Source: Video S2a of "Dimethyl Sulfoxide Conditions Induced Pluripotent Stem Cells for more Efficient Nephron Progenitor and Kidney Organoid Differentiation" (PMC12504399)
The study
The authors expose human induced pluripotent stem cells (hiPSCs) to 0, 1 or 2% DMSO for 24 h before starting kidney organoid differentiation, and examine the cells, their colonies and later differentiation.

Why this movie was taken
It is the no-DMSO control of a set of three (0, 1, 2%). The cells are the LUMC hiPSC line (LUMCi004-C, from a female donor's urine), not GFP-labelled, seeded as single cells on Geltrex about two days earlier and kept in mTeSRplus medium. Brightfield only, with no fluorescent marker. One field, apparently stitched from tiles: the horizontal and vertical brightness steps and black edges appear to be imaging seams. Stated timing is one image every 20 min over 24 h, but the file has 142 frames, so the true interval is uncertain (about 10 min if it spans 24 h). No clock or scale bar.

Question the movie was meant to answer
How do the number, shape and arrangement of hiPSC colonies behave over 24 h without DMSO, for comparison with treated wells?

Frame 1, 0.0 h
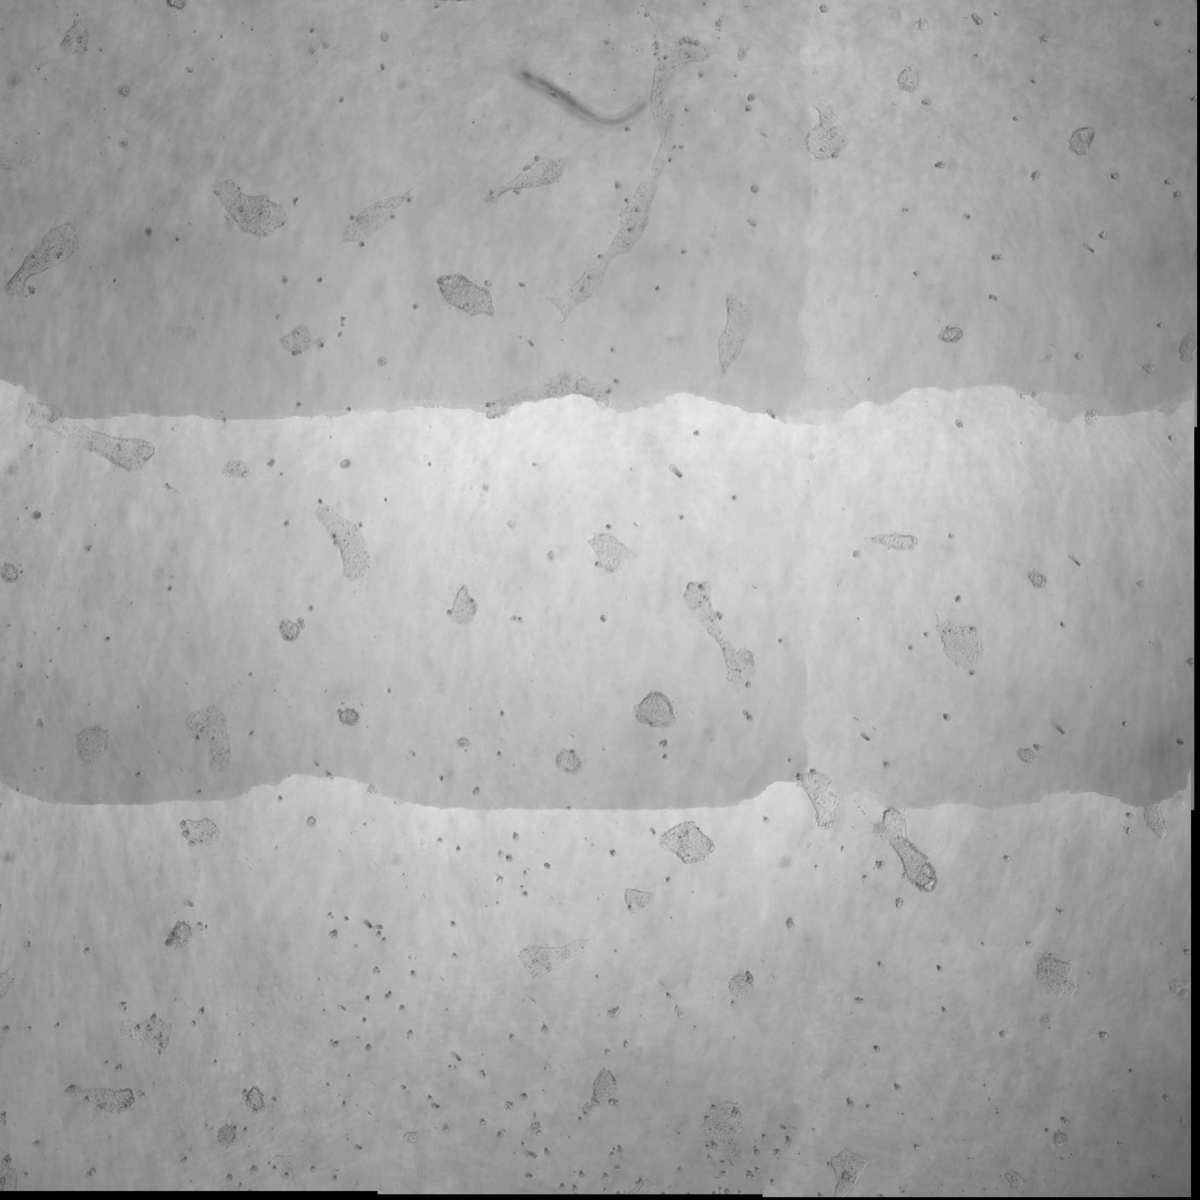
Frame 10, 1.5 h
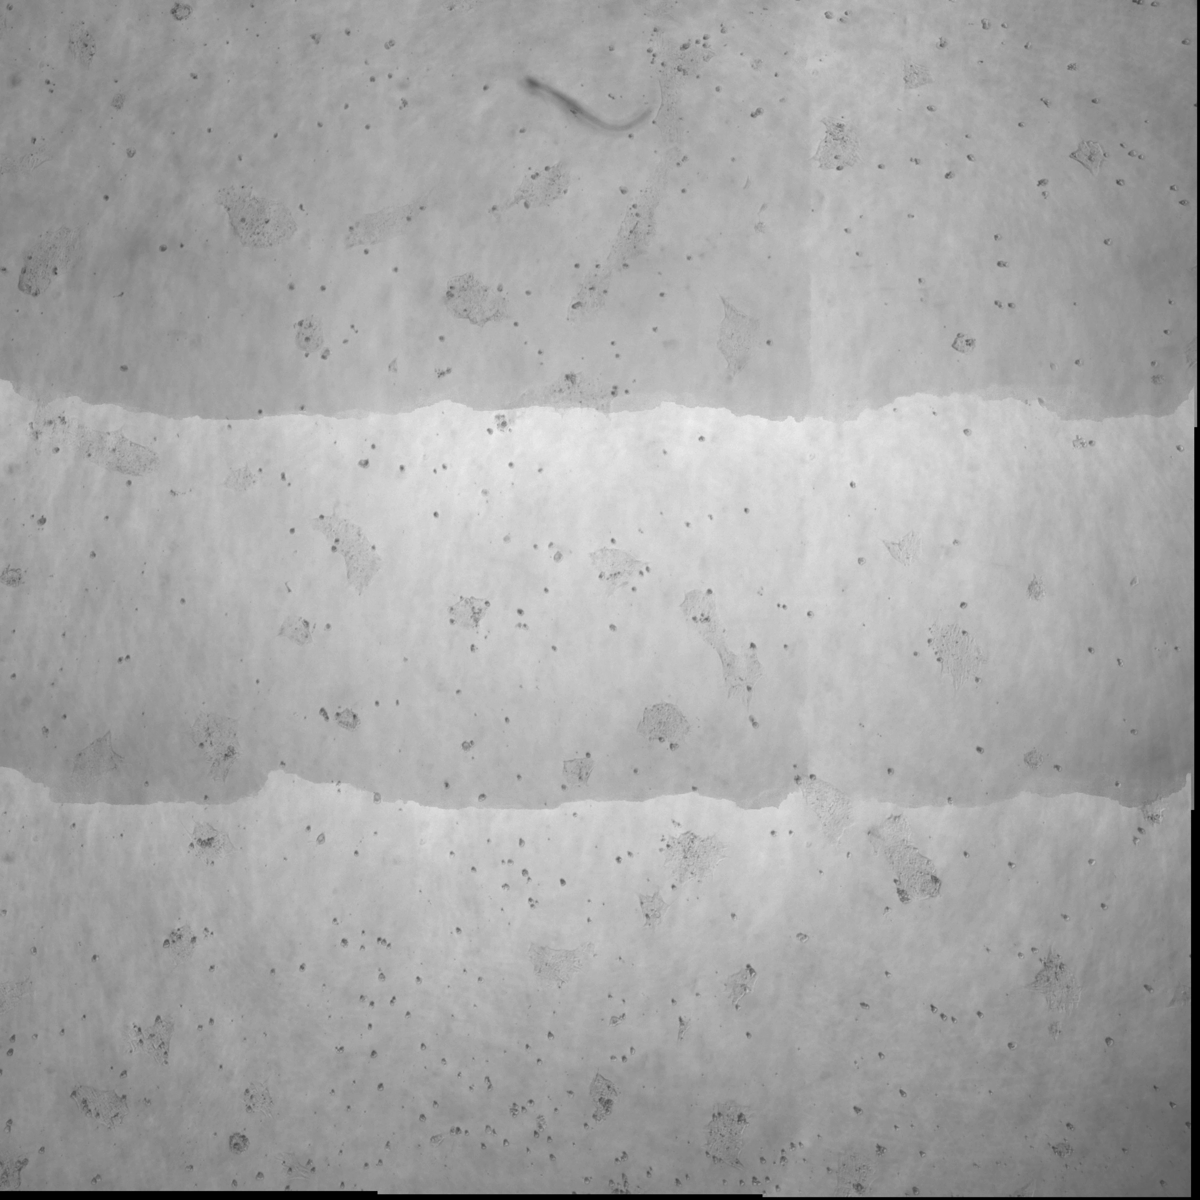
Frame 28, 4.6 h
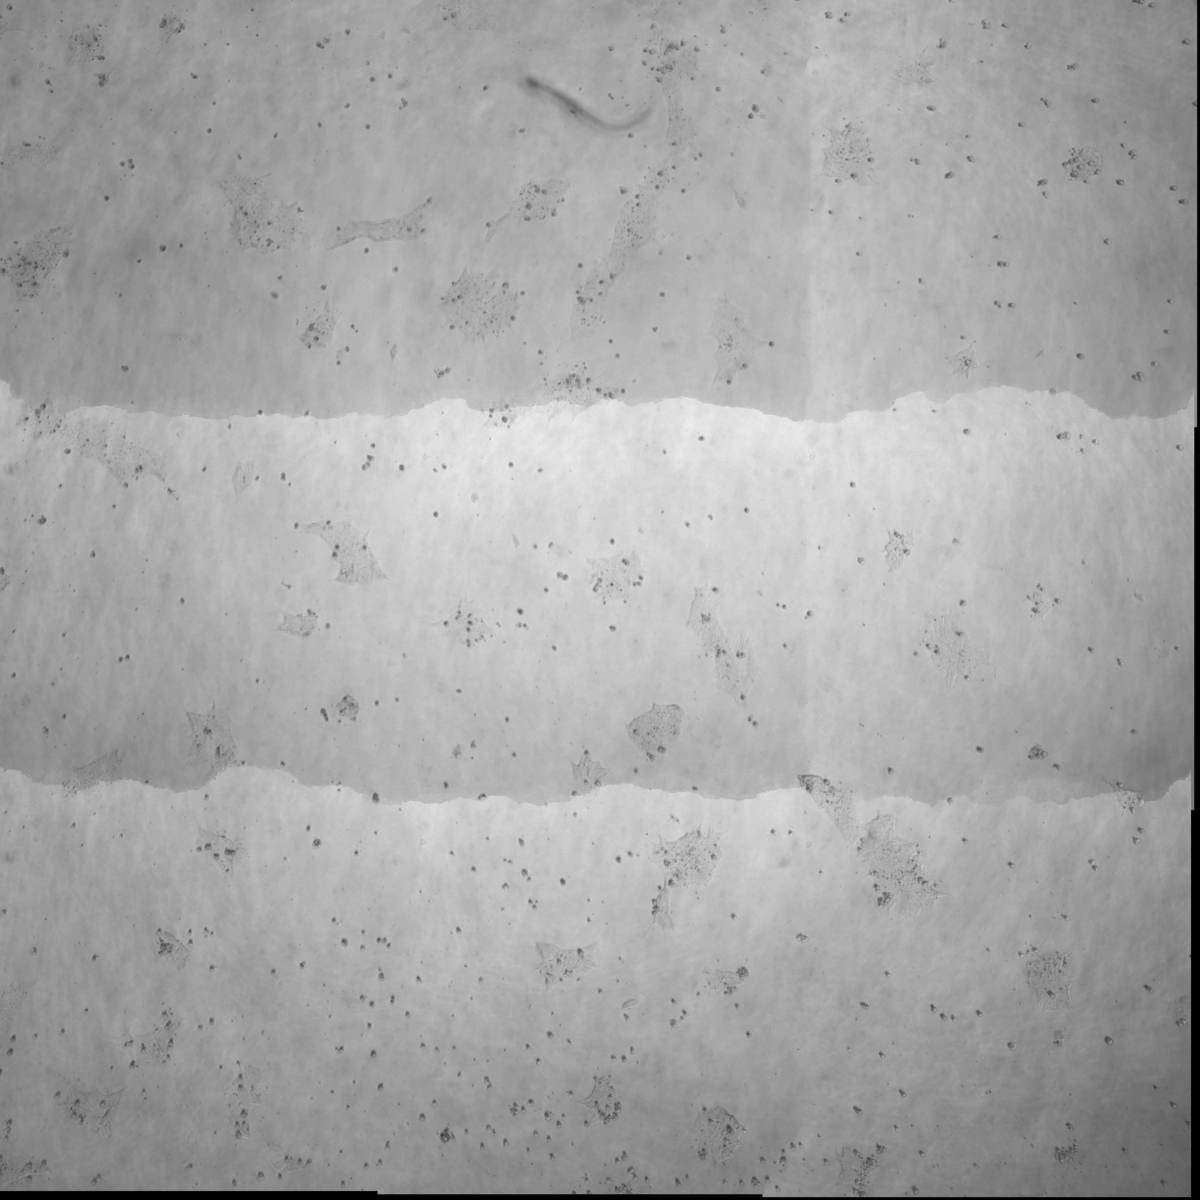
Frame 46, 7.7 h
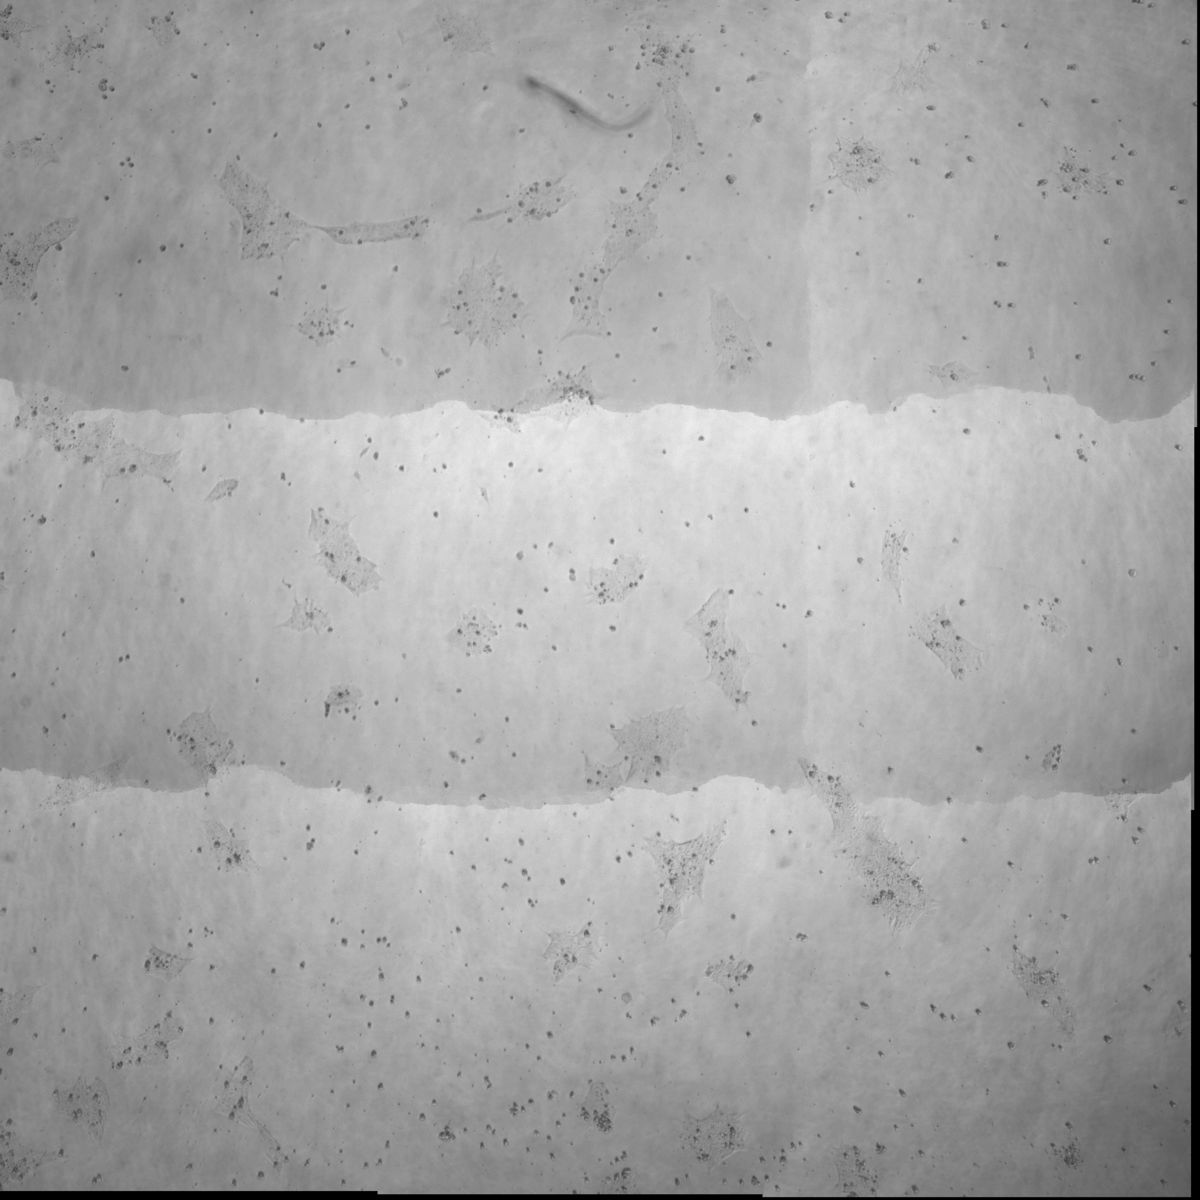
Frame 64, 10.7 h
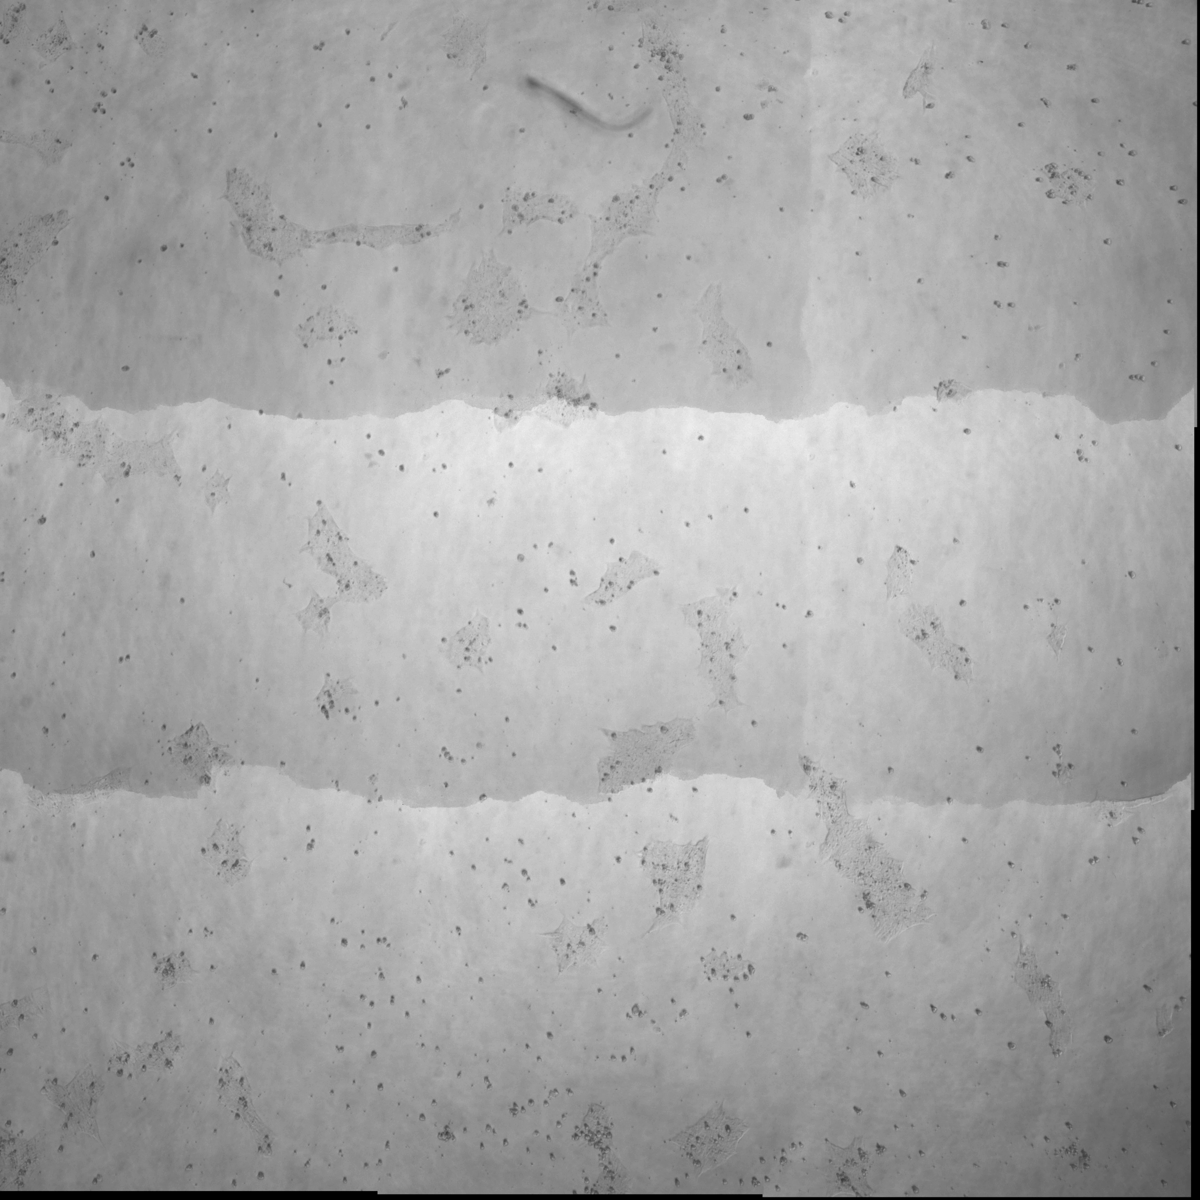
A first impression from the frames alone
Separate colonies tighten, then flatten almost in step within 1.5 h. Seen: colonies with dark, sharp rims draw in over about the first half hour. They then become faint, broad and ragged by about 1.5 h, although bare matrix separates them. Small bodies stay sharp and outlines change, so focus drift alone does not explain it. The notes report that both companion wells also tighten but stay mostly compact at 1.5 h. Inference: a well-wide cue such as temperature, CO2/pH or fresh medium lowers rim actomyosin tension, and the release step may be delayed in the treated wells. The background does not predict a synchronous release. Each condition is one well with inferred identity.

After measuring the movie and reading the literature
Stem cell colonies flatten soon after filming starts
In one untreated well, 23 of 26 measured human stem cell colonies were larger about an hour and a half after filming began, and most were fainter, but they did not spread closely in step, and no earlier tightening showed in the typical colony.

The tests that would settle cause are missing: no sham medium change, no undisturbed plate, no temperature or pH record, no tension reporter, no z-stack. What follows is therefore about shape only.

The flattening is real in this well. Compact colonies with dark rims become faint, wider and ragged. Of 26 curated colonies, 23 were larger at frame 10 and 25 at frame 14, with medians of 1.30 and 1.39; texture fell in 21 of 26. A looser contour gave a smaller gain, 1.17, in 26 of 30, and an uncurated set with debris only 1.05. Focus flickers and produces halos at frames 4, 6 and 7, but debris looks alike at frames 1 and 10, and shifts are small. A rim-darkness score failed to show the rim loss, so that part rests on eye and texture.

Two parts of the claim fail or weaken. Tightening is visible in some colonies at frames 2-4, yet only half of the 26 are smaller at frame 3 and the median is unchanged. Nor are colonies almost in step: a 20% gain begins anywhere from frame 2 to frame 14, with the middle half between frames 6 and 9. A shared start explains that much.

The other movies do not give a simple repeat. The GFP untreated well dips about 3%, returns to its start by frame 5 and gains 30% only at about frame 20, which is hours later at either plausible interval. Presumed DMSO wells shrink more: GFP colonies to 0.86 in 1% and about 0.7 in 2% by frame 6. In brightfield the shrinkage is similar in direction but not significant in the better contours, and onset of spreading differs from control for 1% (p 0.012) but not for 2% (p 0.69). Brightfield well identity is inferred from file order.

The likeliest reading is recovery from handling followed by ordinary spreading. Medium was changed for the DMSO exposure, but temperature, CO2 and fresh medium cannot be separated, and ordinary spreading alone remains possible. Lower actomyosin tension is untested.

The source paper's Fig. 2 plots dose-dependent rounding and a small early rise in convexity in untreated colonies, within error, without discussing it. A 2016 study of human embryonic stem cells reported an initial contraction of about 8 h blamed on transfer, then growth. What is left as new is one well that flattened unusually fast, so I score it low.

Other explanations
1. Ordinary spreading and growth, no handling cue. About 25%. For: area rises all day in both untreated wells; no group contraction precedes it here. Against: ROCK inhibitor was withdrawn about a day earlier, and 30% in 1.5 h is faster than cell doubling would give (inference).
2. Focus drift as the whole cause. About 5%. For: rim contrast and halos flicker with focus. Against: frames 1 and 10 are focus-matched and outlines gain protrusions.
3. Segmentation inflation by debris gathering at colony edges. About 10% as the main cause of the area figure. For: some contours include debris and merge neighbours (a check overlays); uncurated objects gave only 1.05. Against: spreading and new protrusions are visible by eye.
4. Cell death or shedding thinning the colonies. About 5%. For: dark bodies accumulate. Against: outlines expand.
5. Coupling between colonies. Under 3%. Against: broad onset, frames 2-14.
Fresh-medium lipid or growth-factor signalling is a sub-version of the handling explanation and not separable; no paper supporting it was found.

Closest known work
PMC4743914 (StemCellQC, 2016; passages opened) is nearest. H9 hESC colonies on Matrigel in mTeSR contract for about 8 h in all groups, attributed to temperature/CO2 change on transfer, then healthy colonies grow. Same: early shape change after setting up imaging, then expansion. Differs: clear 8 h group contraction there; here no group contraction and spreading within about 1.5 h. Left as new: only that one untreated hiPSC well flattened this fast.
PMC12504399 (source, opened): dose-dependent rounding and a small control transient are plotted but the latter is not discussed.
PMC10064534 (not opened; search listing): colony-edge actomyosin differs from the centre in hiPSC; a lead only.

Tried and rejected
Checks gave no numbers (no printed output, probably time limit). A check mixed debris with colonies. Rim darkness was noisy with focus and background and did not confirm rim loss, so rim fading rests on eye and on the texture fall. Contours in a check were loose; a check is better but still includes some debris. Searches on medium-change contraction, edge actomyosin, LPA/S1P, DMSO and transient RhoA gave one close match. My first draft said that early spreading repeated in the GFP untreated well; a check does not support this and it is withdrawn.

